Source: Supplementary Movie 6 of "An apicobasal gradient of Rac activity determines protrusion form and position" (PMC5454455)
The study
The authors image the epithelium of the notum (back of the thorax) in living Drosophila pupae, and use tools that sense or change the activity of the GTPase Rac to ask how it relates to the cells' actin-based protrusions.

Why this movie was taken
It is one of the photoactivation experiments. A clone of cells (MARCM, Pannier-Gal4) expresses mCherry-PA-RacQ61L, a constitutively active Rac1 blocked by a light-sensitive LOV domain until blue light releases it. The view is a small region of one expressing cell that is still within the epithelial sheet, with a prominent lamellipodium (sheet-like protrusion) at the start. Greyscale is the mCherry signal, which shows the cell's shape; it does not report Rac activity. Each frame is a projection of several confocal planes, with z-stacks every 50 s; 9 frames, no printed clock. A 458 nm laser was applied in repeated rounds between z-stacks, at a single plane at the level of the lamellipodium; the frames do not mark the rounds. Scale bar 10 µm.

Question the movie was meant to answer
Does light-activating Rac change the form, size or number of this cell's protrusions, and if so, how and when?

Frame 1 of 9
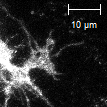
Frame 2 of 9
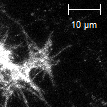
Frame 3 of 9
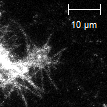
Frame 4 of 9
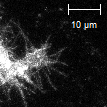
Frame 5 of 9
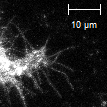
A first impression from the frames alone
The cell exchanges its lamellipodium for long filopodia under Rac photoactivation, with no enlargement of the sheet first. Seen: a gap-pierced sheet about 10 µm across contracts to a compact arm while slender filopodia increase in number and many lengthen, some into previously empty space; no stack shows the sheet expanding. Established: Rac normally drives branched-actin sheets through SCAR/WAVE and Arp2/3, so added active Rac would simply be expected to enlarge the sheet. Inference: a cell already rich in Rac activity may pass a level above which filopodia replace sheets. Spontaneous turnover remains a rival, because this movie has no dark control.

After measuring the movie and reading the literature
Light-activated Rac swaps a sheet for filopodia
While light repeatedly switched on the protein Rac in one fly epithelial cell, its sheet-like protrusion roughly halved and thin finger-like ones appeared and lengthened, which is the result the authors themselves published from this movie.

What this movie cannot settle comes first: it is one cell, with no dark control and no readout of Rac activity. Cause rests on the source paper's controls, and the idea that Rac level sets the form is an inference.

Epithelial cells of the fly notum carry sheets and filopodia at their base. Added active Rac would ordinarily be expected to enlarge a sheet. Here it shrinks. Measured against the arm's own brightness, sheet plus distal arm falls from 52 to 23 µm² over nine stacks, and the loss is 49-57% across four thresholds; frame 1 is always the largest. Total filopodial length beside it rises from about 16 to 53 µm by frames 7-8 and falls back to 40 µm; tips rise from 4 to 10-12. Several tips pass well beyond the old sheet edge, so they are not merely threads left behind. Bleaching could copy part of a fixed-threshold loss, but arm brightness is steady.

Comparison cells narrow the claim. Two of three photoactivated movies show the exchange. The other converting cell, in Movie 5, first enlarges its sheet, so lack of enlargement is 1 of 2. Movie 4's cell makes sheets and keeps them, which the level model accommodates only if that cell stays below the threshold. In unilluminated cells sheet-bearing outlines lose at most about 19% in 400 s, against 40% for the same measure here; yet filopodial length in one dlg mutant cell can rise up to 2.4-fold. It is therefore the large sheet loss together with the lengthening, not lengthening alone, that stands out.

The source paper reports the whole finding. Its legend and Results describe the shrinking sheet and extending filopodia. Fig. 4c is this cell, and Fig. 4f plots 12 sheets and 82 new filopodia, with mean area falling from the first round. Its thesis is the first reader's threshold inference. Photo-insensitive and mCherry cells do not lengthen filopodia comparably. Control sheet area is stated as unaffected but is not plotted in the cited panel.

The nearest outside paper I opened ties the same choice of form to Rac cycling, with GTPase-deficient Rac giving sheets. It is a reason for caution over level as the sole determinant, though it does not test this tissue. The observation is confirmed, the causal reading is likely, the threshold remains untested here, and nothing is new beyond this cell's own numbers.

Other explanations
1. Spontaneous turnover, about 14%. For: in unilluminated Movie 1, 400-s windows give filopodial length ratios of 1.10-2.42 with area ratios of 0.82-1.03 (14 overlapping windows), so lengthening in one cell is not diagnostic; Movie 3 gives 0.55-1.13 and 0.81-1.07 (23 windows). Against: whole-field area here falls to 0.60 and the sheet to 0.43-0.51, beyond both; these outlines include cell body, so the comparison is rough. Published controls average no such lengthening.
2. Retraction fibres as the whole account, about 4%. For: some underside fibres appear as the sheet withdraws. Against: several tips advance into space the sheet never occupied.
3. Light damage, about 3%. Against: photo-insensitive and mCherry controls, shown for length only.
4. Bleaching or focus, about 1% as the whole account.
5. An enlargement between stacks 50 s apart: not excluded; affects only the 'no enlargement first' clause.

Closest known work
PMC5454455 (source, opened): same cell, same observation, same interpretation. What is left as new: only frame-by-frame values for this cell.
PMC6678527 (opened at passages), nearest paper from elsewhere: in cultured fibroblasts GTPase-deficient Rac1/Cdc42 favour broad lamellipodia and fast-cycling mutants favour filopodia through formins. Same choice of form; differs in that cycling rather than level decides, and GTPase-deficient Rac gives sheets.
PMC11519390 (opened at passages): in Drosophila cells CYRI excess, which opposes WAVE recruitment, collapses lamellipodia into a spiky shape. Similar shape; opposite direction of Rac-WAVE signalling.
PMC7882613 (not opened; search result only): loss of Arp2/3 abolishes lamellipodia and its title reports more filopodia; no Rac activation.

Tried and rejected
Arc-crossing counts gave no clear rise and missed visible filopodia; replaced by ridge tracing, and reported as adverse. A claim that filopodial growth lags sheet loss was dropped because it depends on ridge threshold. Bleaching was stress-tested by dimming frame 1. The same area and length measures on Movies 1 and 3 showed that lengthening alone is not diagnostic. Movie 5's growth figure is approximate because a fixed line cuts its sheet. Five literature searches found no independent report of photoactivated Rac converting sheets to filopodia.

